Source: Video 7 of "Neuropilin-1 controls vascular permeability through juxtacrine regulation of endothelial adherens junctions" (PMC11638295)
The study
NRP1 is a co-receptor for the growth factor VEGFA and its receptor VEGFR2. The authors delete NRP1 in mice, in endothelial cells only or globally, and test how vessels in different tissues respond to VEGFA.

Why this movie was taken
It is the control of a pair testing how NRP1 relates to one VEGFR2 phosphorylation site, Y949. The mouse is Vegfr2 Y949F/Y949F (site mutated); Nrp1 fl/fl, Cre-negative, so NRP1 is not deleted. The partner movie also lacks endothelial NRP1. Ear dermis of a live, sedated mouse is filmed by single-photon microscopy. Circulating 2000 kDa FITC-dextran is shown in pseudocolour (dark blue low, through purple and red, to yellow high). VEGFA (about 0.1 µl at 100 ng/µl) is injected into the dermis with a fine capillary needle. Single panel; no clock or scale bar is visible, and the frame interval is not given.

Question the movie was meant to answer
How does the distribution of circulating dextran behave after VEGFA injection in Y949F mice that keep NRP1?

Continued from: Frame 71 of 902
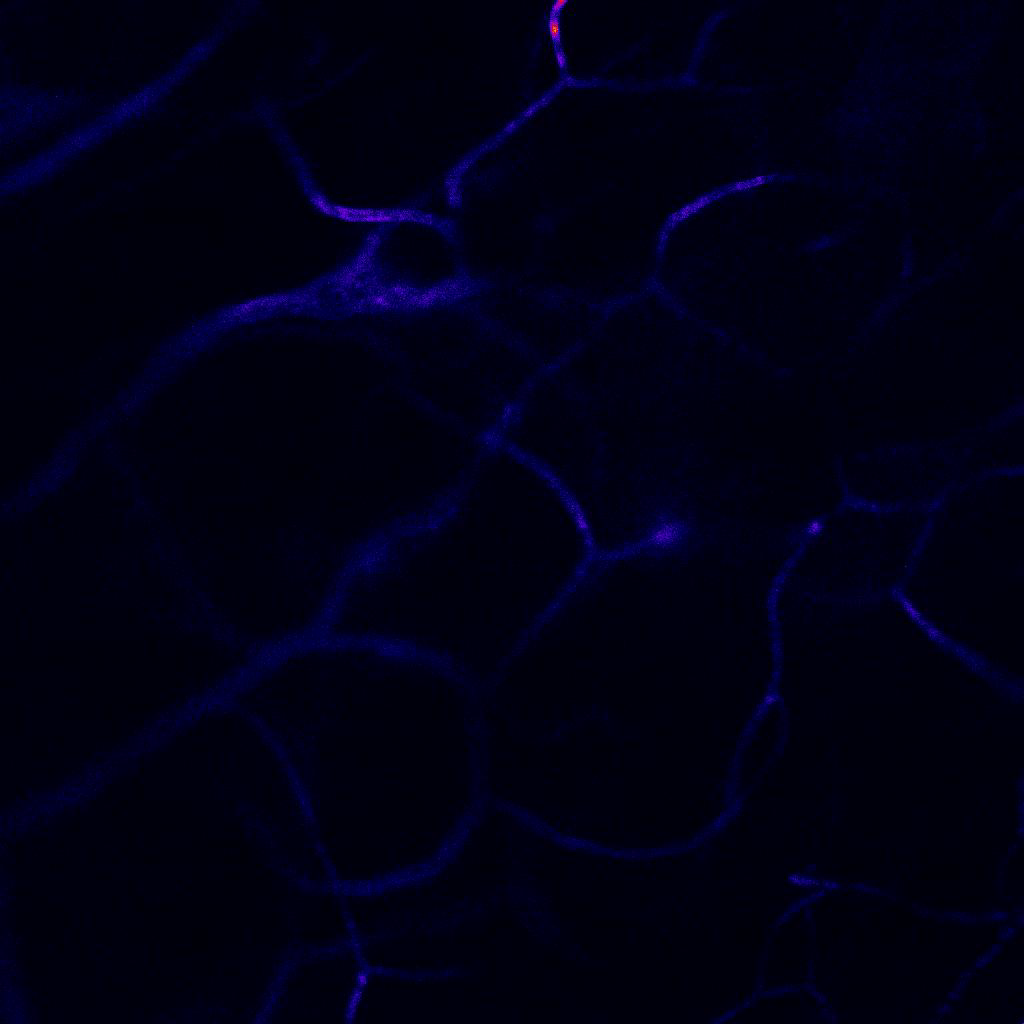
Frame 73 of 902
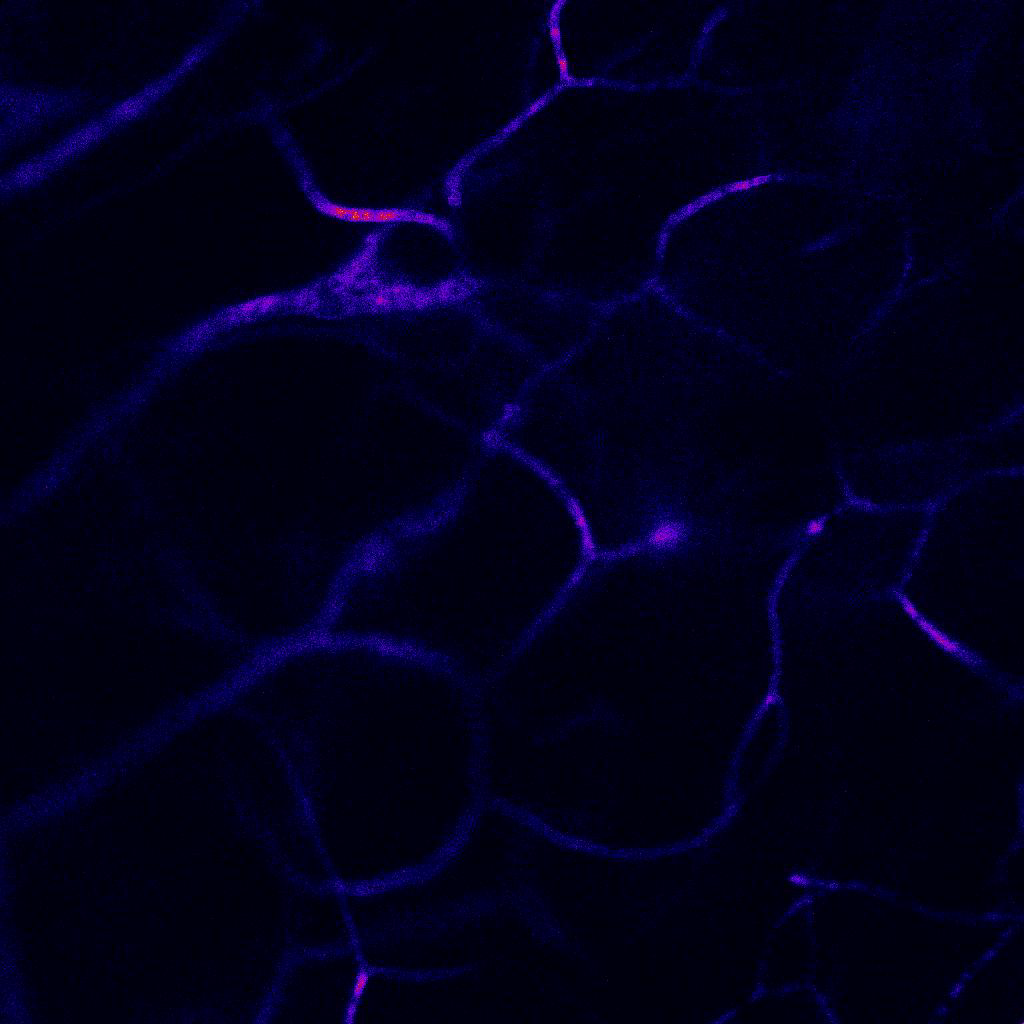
The vessels themselves probably changed little here: nearly the whole network brightens in one step between frames 71 and 72, from the upper junction and its feeding capillary to the wide vessel at the far upper left and the right-hand capillaries. Blood flow or VEGFA signalling would hardly raise dextran signal in so many separate vessels at once, so a change in illumination or detector gain is the likeliest cause, and brightness before and after this step should not be compared as leak.

The lumens keep their outlines and branch points. The upper junction now shows darker specks within its plasma, probably blood cells excluding dextran, and its edge has no spreading halo. The compact focus ending the short central capillary brightens along with that capillary but stays in place and hardly widens, so this gives no new support for leak. A few lower-left capillaries stay dim or fade slightly, suggesting small depth shifts continue. Leak from these Y949F vessels remains unproven.

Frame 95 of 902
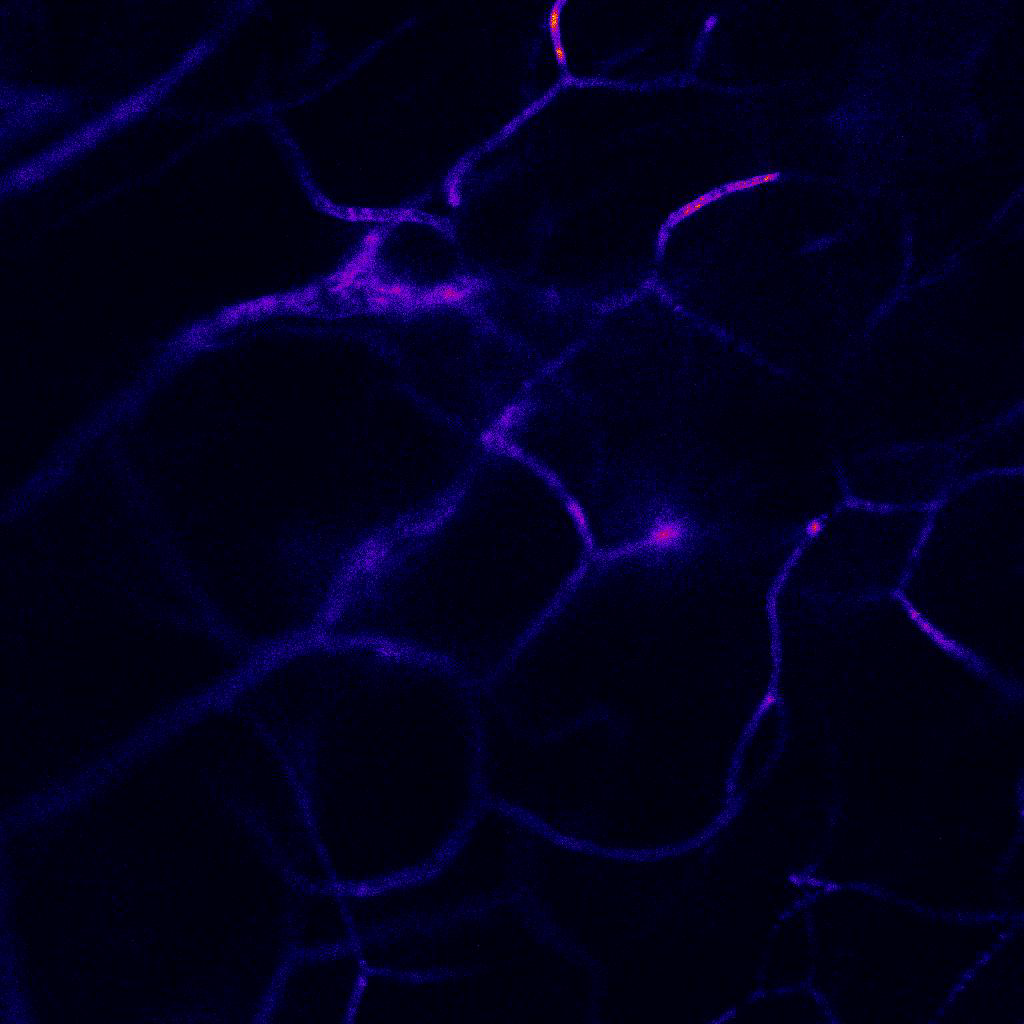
The Y949F vessels may be starting to leak where a capillary crosses the oblique venule-like vessel. Dextran signal at that crossing nearly doubles and widens into a fuzzy patch, and weak haze grows beside the venule's swollen middle. The near end of the upper junction gains about a third. Over the same frames the lower loop and the right-hand capillaries gain less than a fifth and keep sharp edges, which argues against a general rise in plasma label.

The compact focus ending the short central capillary also brightens, but it stays in place at the point where that capillary leaves the focal plane. A few faint deeper vessels become clearer too, so slow depth drift probably explains much of that focus and could contribute at the crossing.

If the crossing is leaking, Y949 phosphorylation is not essential for junctions to open; NRP1-supported signalling through other VEGFR2 sites is one possible route. The bright capillary above the upper junction dims, probably from changing plasma and red-cell content.

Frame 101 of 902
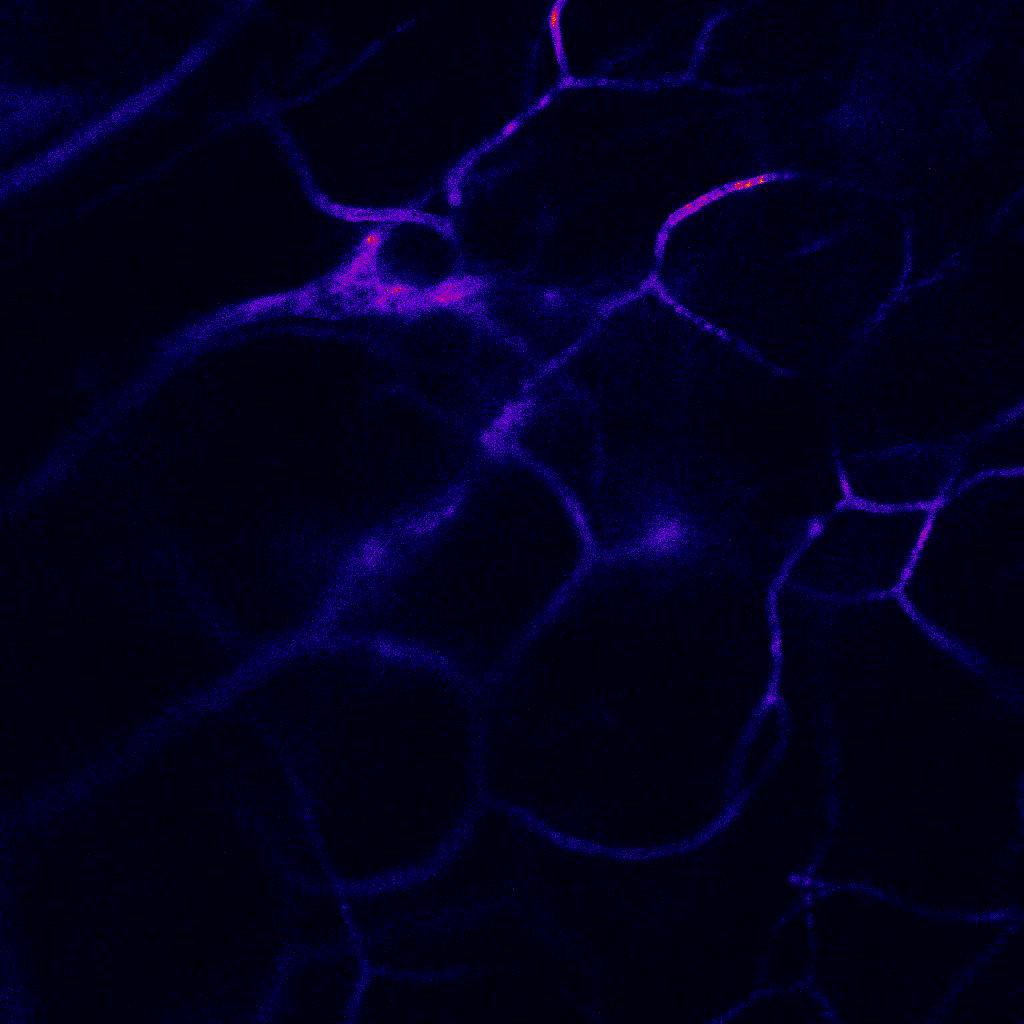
The focus that ends the short central capillary turns out to be part of a continuous vessel, so it is probably a plasma-filled bend rather than a leak site. When the focal plane swings to another depth by frame 97, a different set of vessels appears. The capillary then runs straight through this focus and on toward the right-hand network, and the focus becomes far brighter than the lumen on either side. By frame 99 the brightness has halved, and by frame 101 only a soft blur is left. Dextran held in the tissue would not come and go so quickly, whereas a loop of plasma turning steeply through the plane would.

The plane does not return exactly to where it was. Right-hand capillaries that had been faint are sharp again by frame 101, and the upper junction and arch brighten with them. Part of the brightening at the junction is therefore a depth effect and adds little evidence for leak. The fuzzy patch at the capillary crossing is still there after the swing, so it remains the better candidate, but leak from these Y949F vessels is not yet proven.

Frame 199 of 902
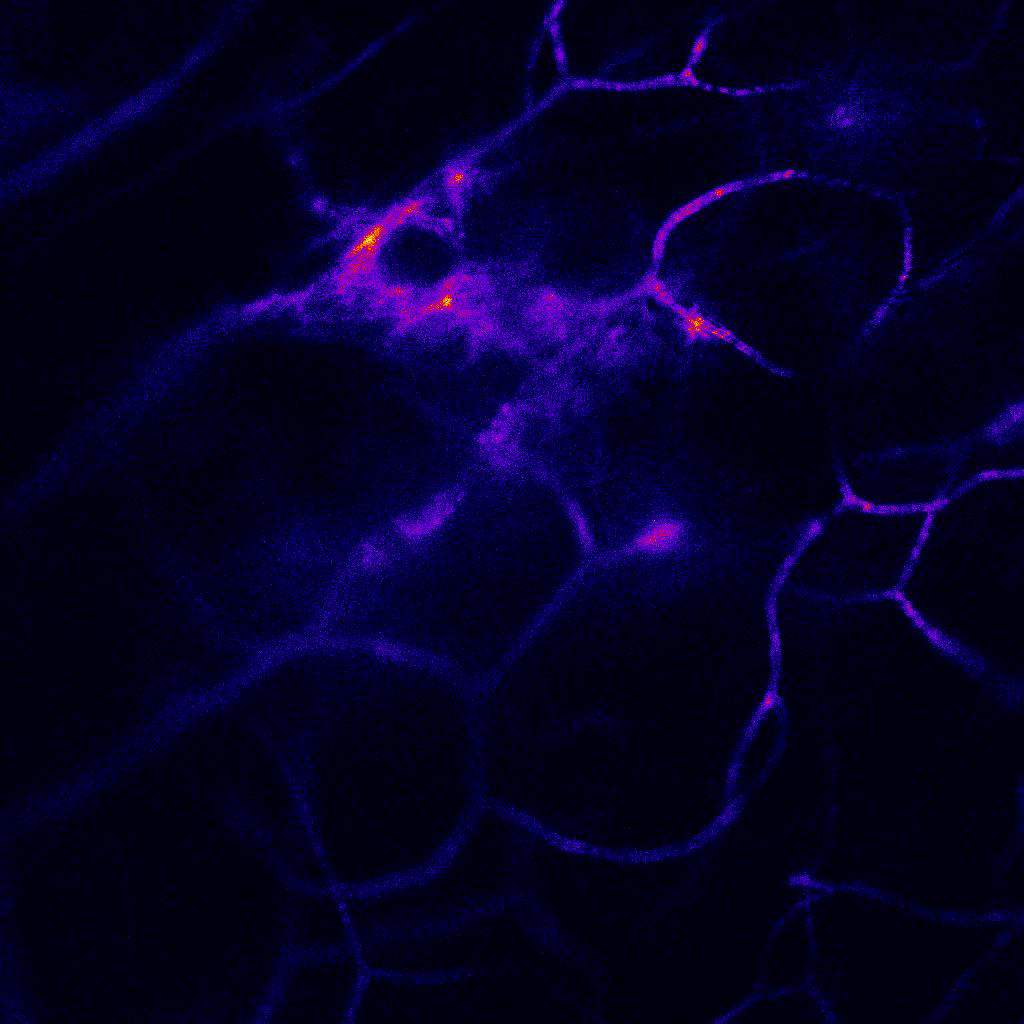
The barrier is now leaking around the upper junction, and dextran is spreading into the dermis rather than staying in the vessels. Signal builds in and beside this venule-like junction from the start of the interval. Streaky haze fills the formerly dark tissue toward the arched capillary and around the capillary crossing, so that hazy tissue grows from about 5% of the field at frame 111 to 13% at frame 199. The streaks probably show dextran spreading between collagen bundles, while a round structure beside the junction keeps excluding it. A fainter, deeper haze also grows on both sides of the oblique vessel.

From about frame 185 smaller foci appear on the capillary just above the junction, on the arch's lower limb, where signal juts beyond the lumen, and at the right margin. Right-hand capillaries stay sharp and the tissue around them dark, which argues against defocus or a general rise in label. The junction's feeding capillary fades and breaks up, perhaps from altered flow.

So with NRP1 present, phosphorylated Y949 is not essential for leak here. VEGFA is the probable driver: in wild-type ear dermis the same kind of microinjection caused leak with VEGFA but not with buffer (PMC6048163), so needle injury is less likely, though not excluded here.

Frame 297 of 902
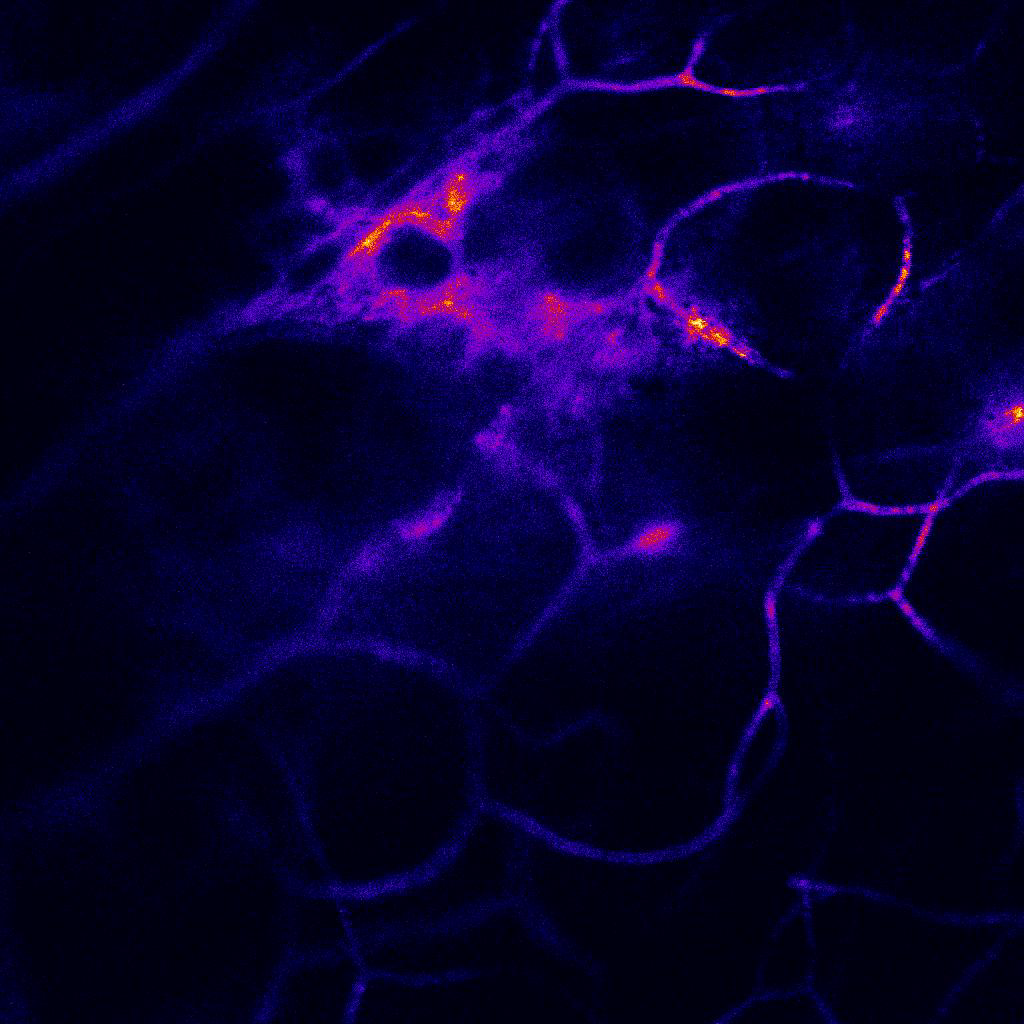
The Y949F vessels are still losing dextran, both by filling established leak sites and by recruiting new tissue. Around the upper junction, dextran builds up fastest until about frame 230, then more slowly. It packs against the still-dark round structure, probably a follicle or fat cell, and extends along the base of the capillary above. Hazy tissue spreads from about 13% to 22% of the field, so entry and spread of this very large dextran both continue.

To the left of the junction, dextran now outlines several further round bodies that stay dark, and fine haze gathers between the arch and the right margin. On the arch's lower limb, separate foci grow into an irregular sleeve beyond the lumen. The focus at the right margin brightens steeply until about frame 270 and gains a halo. This probable leak site far from the junction weakens needle injury as the sole cause, since nearby capillaries stay sharp. The arch's far limb brightens but stays narrow, fitting plasma-rich or slowed blood.

The compact central focus hardly grows while the tissue around it fills with haze, as expected of a plasma-filled bend rather than a source.

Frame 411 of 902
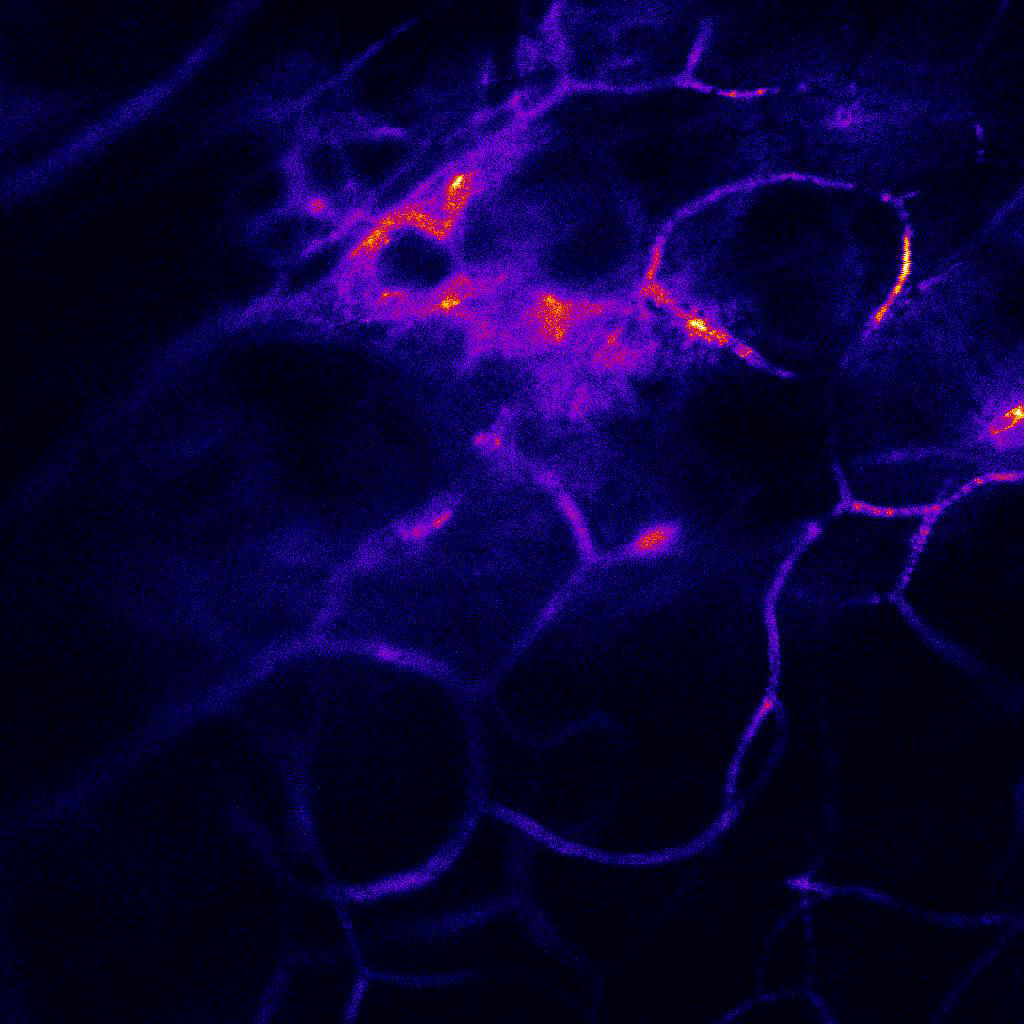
The leak has slowed at its first sites but keeps spreading into new tissue. Around the upper junction dextran now accumulates at roughly half the earlier rate, probably because the pressure driving it has fallen, some openings are narrowing, or the collagen holds these huge molecules where they emerge. Yet hazy tissue still grows from about 22% to 32% of the field. The centre between the oblique vessel and the right-hand network thickens, and the haze between the arch's far limb and the right margin nearly doubles. The round structures stay dark. No established pool clears, so this label cannot show whether the junctions have resealed.

Leak is probably also appearing higher up: haze beside the capillary stem above the junction doubles, and a small focus to the left of the junction brightens from about frame 320. The right-margin focus also strengthens. The arch's lower sleeve no longer grows, while its far limb brightens within a narrow lumen, which fits changing plasma content better than leak.

The central capillary and lower loop brighten modestly too, so small depth or flow changes limit how much of the gain can be called leak.

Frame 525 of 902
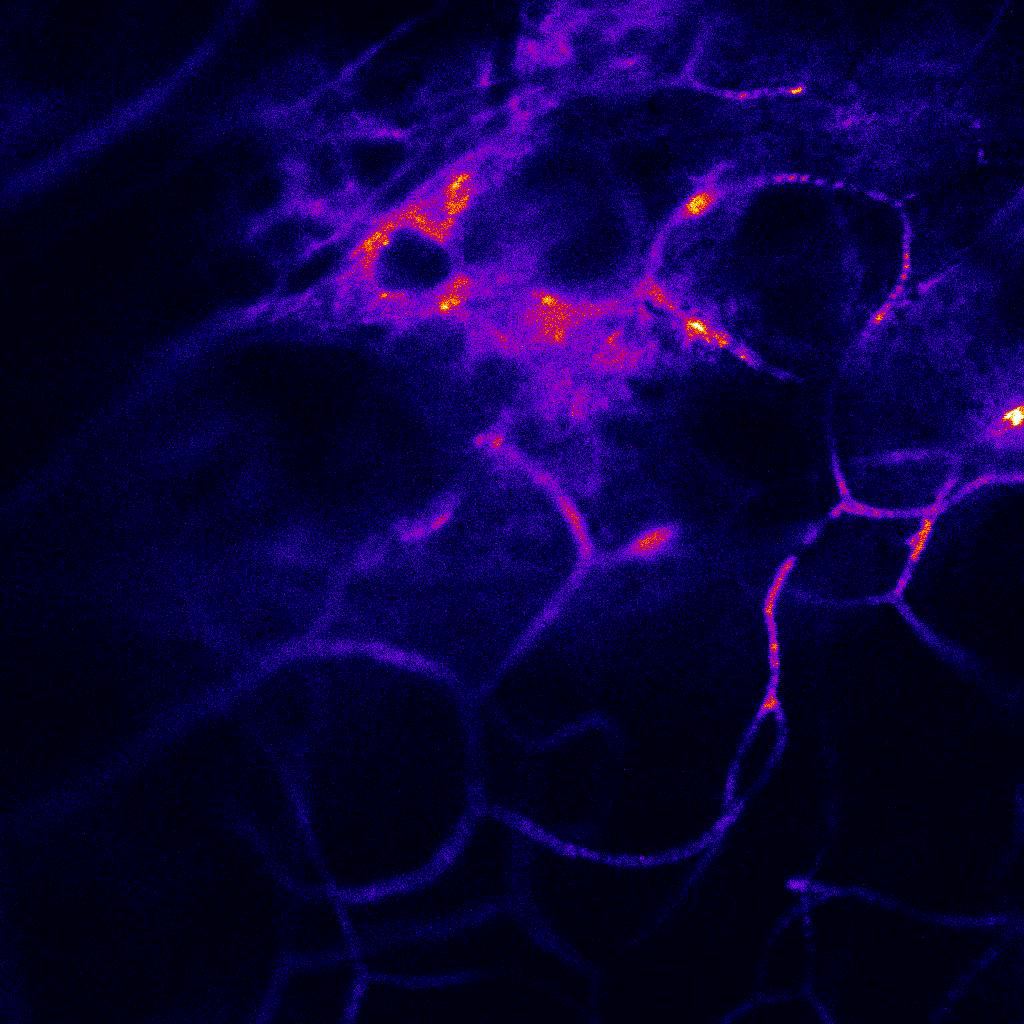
The Y949F vessels are now leaking most actively around the capillary stem above the upper junction. Haze there nearly doubles, climbs most steeply between about frames 460 and 500, and broadens until it obscures the vessel, making the leak I only suspected there convincing. Finer haze extends from it toward the upper right, while the older pools between junction and arch change little, probably because collagen holds these large molecules.

On the arch, blood flow probably changes at about frame 417. The far limb loses its bright stretch within a few frames, and at the same moment a focus appears on the upper limb, rises for about 30 frames and stays in place. A new endothelial opening could explain it, since faint haze spurs outward. Because the two changes coincide, plasma collecting in the lumen after flow was redistributed is just as plausible. Beads of red cells and plasma keep changing along the same capillary, and the lower limb flashes along its lumen at frame 505, so blood still reaches these segments.

Late, scattered leak fits uneven VEGFA exposure or local endothelial sensitivity, though neither is visible here.

